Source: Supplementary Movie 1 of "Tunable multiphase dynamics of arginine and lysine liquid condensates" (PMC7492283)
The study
The authors make liquid droplets in a test-tube system, with no cells, by mixing positively charged chains of a single amino acid, poly-L-lysine (polyK) or poly-L-arginine (polyR), with negatively charged uridine nucleotides or poly-uridine RNA. They compare the material properties of the droplets and ask how the two polymers behave when both are present.

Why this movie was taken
It belongs to the experiments on droplets prepared with both polymers, in which contacts between droplets are filmed to follow their changes in shape. PolyK is fluorescently labelled (shown white); polyR carries no label, so material without polyK looks dark, as does the surrounding buffer. Single grayscale panel of many droplets in a coated, coverslip-bottomed well. The printed clock runs from 0 to 1209 ms over 14 frames, about 93 ms apart. Scale bar 20 µm. The exact UTP concentration and polymer lengths for this movie are not stated.

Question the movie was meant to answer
What happens when neighbouring droplets meet, and how do the labelled and unlabelled parts of a droplet each behave over time?

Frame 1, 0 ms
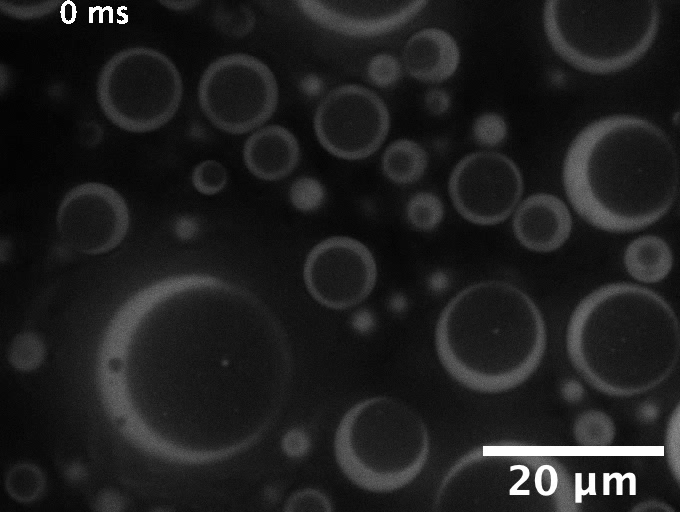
Each droplet here is a two-phase condensate, held together by positively charged chains binding negatively charged uridine nucleotide or RNA. PolyK concentrates in the labelled shell, and the weakly labelled core is most probably the polyR-rich phase rather than trapped buffer, though polyR itself is unseen. The core's faint signal above the surrounding buffer suggests that a little polyK remains there, or that it picks up out-of-focus light from the shell. In related work, arginine's guanidinium group binds nucleotides more strongly than lysine's amine, giving a denser, more viscous phase. Such a phase would be expected to sit inside, with the polyK liquid wetting it and lowering the cost of its interface with buffer.

At time zero the two liquids are already demixed. Shells and cores have smooth, round outlines, as surface tension would produce, and many cores sit off-centre, so they are probably free to move within the shell. The largest droplet holds small dark inclusions in its thick shell, perhaps polyR-rich droplets not yet merged with the core. Small, evenly labelled droplets may lack a core or be sectioned through their shell. Several neighbours nearly touch without visible bridges. The test is whether shells fuse on contact, and whether cores follow at the same pace.

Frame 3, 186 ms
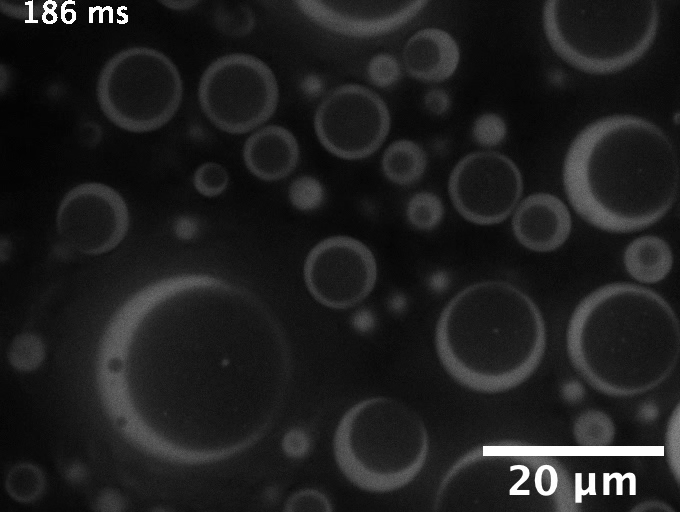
No droplet fuses in this interval, and the shells and cores keep their round outlines and arrangement. The closest neighbours, including a medium droplet and the smaller one almost touching it, remain two separate circles with no labelled neck between them. A thin film of buffer probably still separates the polyK shells and must drain and rupture before surface tension can pull them together, though a gap in depth could also keep them apart.

The cores stay off-centre, each displaced in its own direction, and the small dark inclusions in the largest shell hold their places. Any drift or merging inside the droplets is therefore too slow to show in 186 ms.

One small core-bearing droplet shifts by roughly 0.2 µm, about what Brownian motion would give a droplet this size in watery buffer, so it is probably free. The other core-bearing droplets move less than about 0.05 µm, whereas a free 5 µm droplet should wander about 0.25 µm. Most are therefore probably resting on, or weakly held by, the coated floor, so neighbours that nearly touch are not being pushed together.

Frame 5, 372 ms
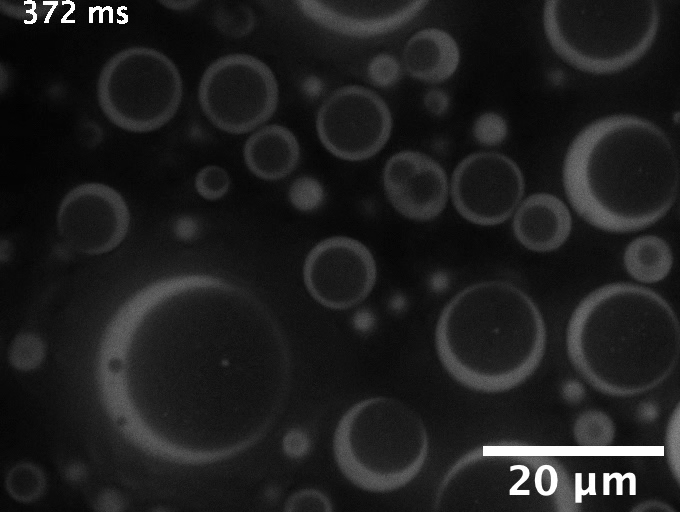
The polyK shells of two neighbouring droplets have fused while their cores remain distinct, so coalescence proceeds at different rates in the two phases. At 279 ms the two droplets were still apart in this optical section; by 372 ms a single oval shell lies between their former positions, with no neck left. Once the film between them had ruptured, surface tension did most of the shell's reshaping within about 93 ms, as expected for a fairly fluid polyK liquid.

Two weakly labelled cores now sit side by side in that shell, partly divided by a faint labelled band. A thin polyK film probably still has to drain between them, and a low core–shell tension or a more viscous polyR-rich phase would slow their union.

The two sections probably do not tell the whole story. The parents were held about 1.5 µm apart through 186 ms, and spheres of their visible widths would make a droplet under 6 µm across, not the 7.4 µm seen. At 279 ms the lower partner suddenly widened, and its core opened into a faint halo reaching toward the upper one. An unseen droplet at another depth probably joined it first and bridged the gap, although both parents may instead have been cut away from their equators. Droplets elsewhere stay separate.

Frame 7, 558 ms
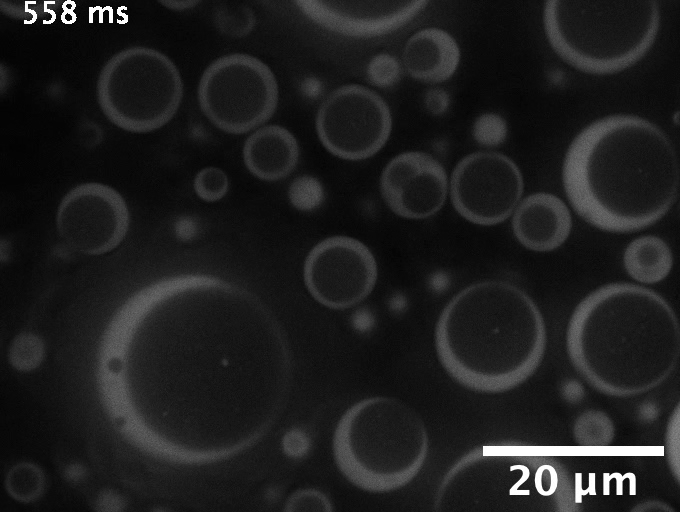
The polyK shell finishes relaxing while the two cores inside it stay separate, so the outer liquid completes its fusion well before the inner one. The fused droplet goes from oval at 372 ms to nearly round at 465 ms and circular by 558 ms. With a width of about 7 µm, that implies a capillary velocity of at least tens of µm/s, as expected when surface tension drives a fairly fluid shell.

The larger core has become a sharp, round disc near the shell's edge, and the smaller, hazier one abuts it. A thin polyK-labelled line still runs along their contact, supporting the idea of an undrained film. The hazier core may lie partly at another depth, so some of the apparent contact could be overlap. Once the shell is round, its shape change no longer pushes the cores together, so slow film drainage probably limits their merger.

The fused droplet almost touches its larger neighbour, but no labelled neck joins them.

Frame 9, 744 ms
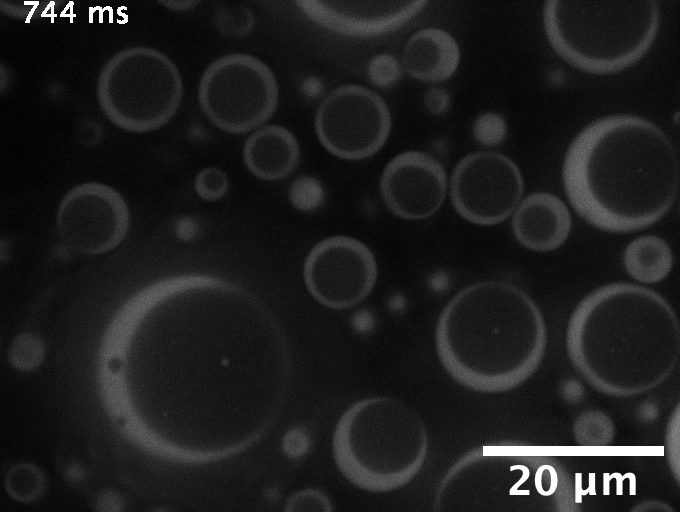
The polyR-rich cores now fuse, completing the merger of the droplet's second phase after a delay. By 651 ms the polyK-labelled line between them has gone and a single core, elongated along the line that joined them, fills most of the shell. By 744 ms it is shorter and wider but still slightly oval, and larger than either parent in section. Any polyK film between the cores therefore ruptured between 558 and 651 ms, and core–shell interfacial tension is now rounding the merged core.

The cores stayed apart for at least about 190 ms after the shell fused. Film drainage can explain that wait, but the two cores may also have had to come together in depth. Once joined, the core rounds more slowly than the shell did. Its length-to-width ratio falls only from about 1.26 to 1.15 in 93 ms, whereas the larger shell went from 1.21 to 1.05 in the same time. A more viscous polyR-rich phase, a lower core–shell tension, or both would give this slower pace.

The shell stays round throughout, so the core rearranges inside it without visibly deforming the outer surface. PolyK forms a thick crescent opposite the off-centre core. The larger neighbour remains separate.

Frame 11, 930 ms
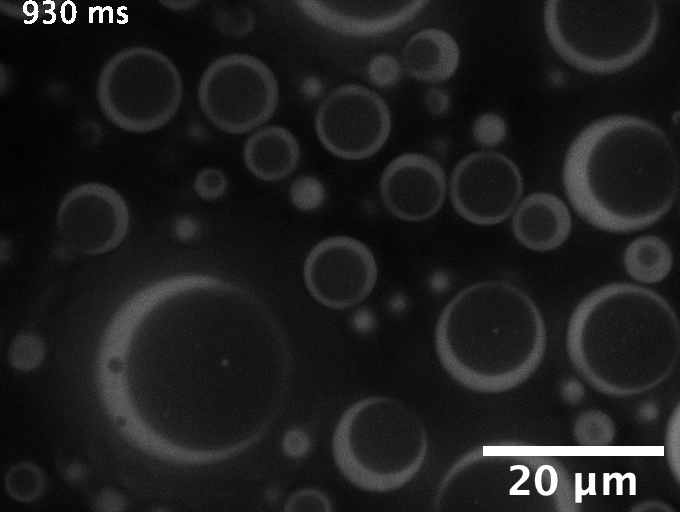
The merged, probably polyR-rich core is still relaxing inside a shell that is already round. Its length-to-width ratio falls from about 1.15 to 1.09 between 744 and 930 ms, so core–shell tension keeps driving it toward a sphere several frames after the polyK shell stopped changing. This lag supports a core that flows less easily than the shell, a weaker tension at the inner interface, or both. Neither phase mixes into the other, as the boundary between labelled shell and weakly labelled core stays sharp. Coalescence has reduced interfacial area without undoing the demixing.

The core remains off-centre with the polyK crescent on the same side. Moving an enclosed core sideways costs almost no surface energy, so little drives it back to the middle. The whole droplet drifts about 0.2 µm, carrying its core along, by Brownian motion, residual flow or late settling after fusion.

No other droplets clearly fuse. The fused droplet's larger neighbour and the other closely spaced pairs keep separate shells, and their positions hardly change. They probably stay apart because they are held in place on the floor as well as because a buffer film must rupture, so this movie cannot say which step limits fusion.

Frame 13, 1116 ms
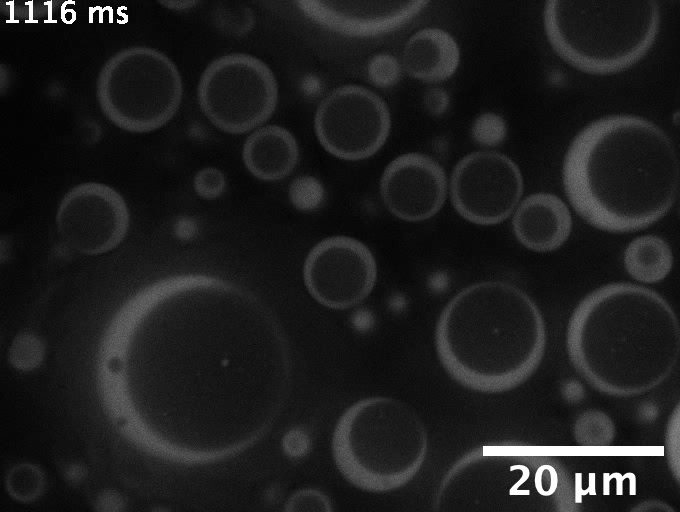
The merged core now finishes rounding, and this interval shows no further coalescence. Its remaining elongation disappears between 930 and 1116 ms, as the length-to-width ratio falls from about 1.09 to within measurement error of a circle. The inner interface has thus taken roughly 370–470 ms from joining to become round, several times longer than the larger outer shell. The droplet now behaves as two immiscible liquids near mechanical rest, with a sharp boundary and no sign of mixing or re-splitting. Its core remains off-centre beside the polyK crescent, consistent with little restoring force on an enclosed core.

Neighbouring shells still do not join. The fused droplet and its larger neighbour have stayed nearly touching for over half a second, with a steady apparent gap of about 0.2 µm, far longer than the shell needed to reshape once fusion began. Both are probably held in place by the floor, with a buffer film or small depth gap between them.

In the largest shell, both dark inclusions persist in place, so neither dissolves nor merges with the core in this interval.

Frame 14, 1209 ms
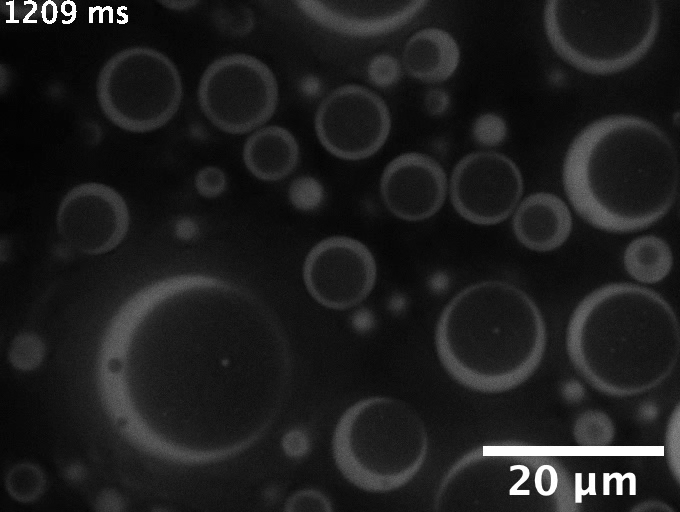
The fused droplet stays at mechanical rest, and no further shells or cores merge. Its one round core, probably rich in polyR, remains off-centre beneath the polyK crescent, and its larger neighbour and the other close pairs still show no labelled necks. Over the whole movie, the shells of the one fusing pair joined and rounded first, and their cores joined after a delay and rounded more slowly, without mixing into the polyK phase. One event cannot show how typical that delay or that difference in pace is.

The rest of the field is almost static. Droplets that never fused keep their shells, cores and inclusions, including faint centres in some small droplets that have been visible since the start. Both inclusions in the largest shell are still there, so these small bodies, probably polyR-rich, have lasted the whole 1.2 s beside a large core without joining it. The one clearly mobile small droplet keeps drifting, and its core has become smaller and hazier over the last few hundred milliseconds, most probably because the droplet moved in depth.

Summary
The droplets are two-phase condensates: a fluid polyK shell surrounds a weakly labelled core, probably polyR-rich. Both bind negatively charged uridine nucleotide or RNA, yet they remain demixed. A related mixture of UTP, polylysine and a short arginine peptide also nests an arginine core in a polylysine shell [PMC12232295], and arginine chains bind anionic partners more tightly and flow more slowly than lysine chains [PMC12167954].

At 0 ms most sectioned droplets already have smooth, round shells and cores. Two small neighbours stay separate in this section through 279 ms; by 372 ms their shells have fused into one oval around two cores. The shell is nearly round by 465 ms and circular by 558 ms, while a faint polyK line still separates the cores. The cores join between 558 and 651 ms, are still oval at 744 and 930 ms, and are round by about 1116 ms. Surface tension probably drives both reshapings. Film drainage, or the cores coming together in depth, may set the delay. The droplet ends with a single core off-centre beside a polyK crescent. No other pair clearly fuses, and most neighbours hardly move, so they are probably held on the well floor.

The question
When these neighbours meet, their labelled polyK shells fuse and round first, and their unlabelled cores fuse later inside the common shell without mixing into it. The core delay was about 190–370 ms. The unlabelled phase also relaxes more slowly: its elongation decays over roughly 200 ms, against about 50 ms for the larger shell. The 372, 465 and 558 ms frames show a shared shell with separate cores; 651 to 1116 ms show the cores joined and rounding.

The movie answers the sequence clearly for one pair, but the question only partly. One event cannot establish typical times, 93 ms sampling misses the shell's first contact, and polyR is not labelled. The slower core could reflect higher viscosity, a lower core–shell tension, or both. The fused droplet has about twice the volume the parent sections predict, and the parents were about 1.5 µm apart, so an unseen third partner is likely, though off-equator sectioning remains possible.

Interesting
1. Many cores lie against one side of their shell, in different directions. In the largest droplet, polyK thins there to a faint rim that can still be traced. This favours a core fully enclosed but free to sit anywhere, although blur from out-of-focus shell could mimic a film. The off-centring is certain, the cause is not. Z-stacks with labelled polyR would show whether a continuous film or a contact angle exists.

2. Small dark inclusions persist in the largest droplet's shell for 1.2 s, although the fused pair's cores merged well within that time. They may be polyR-rich droplets that formed late or are held off by polyK films. In a companion movie, adding labelled polyR makes many small polyR droplets appear inside polyK droplets, which fits this reading. I am moderately confident they are a separate phase. Labelled polyR and longer movies would test identity and fate.

3. A bright speck in the largest core, and another in a second large core, show no motion beyond a few hundredths of a micrometre in 1.2 s. A freely diffusing submicron particle in water should wander visibly, so the cores may be thousands of times more viscous than water, a range reported for some arginine condensates [PMC12167954] and compatible with the slow core rounding. The specks may instead be anchored, since the droplets themselves are nearly still. Tracking added beads and photobleaching labelled polyR would measure core viscosity and mobility.

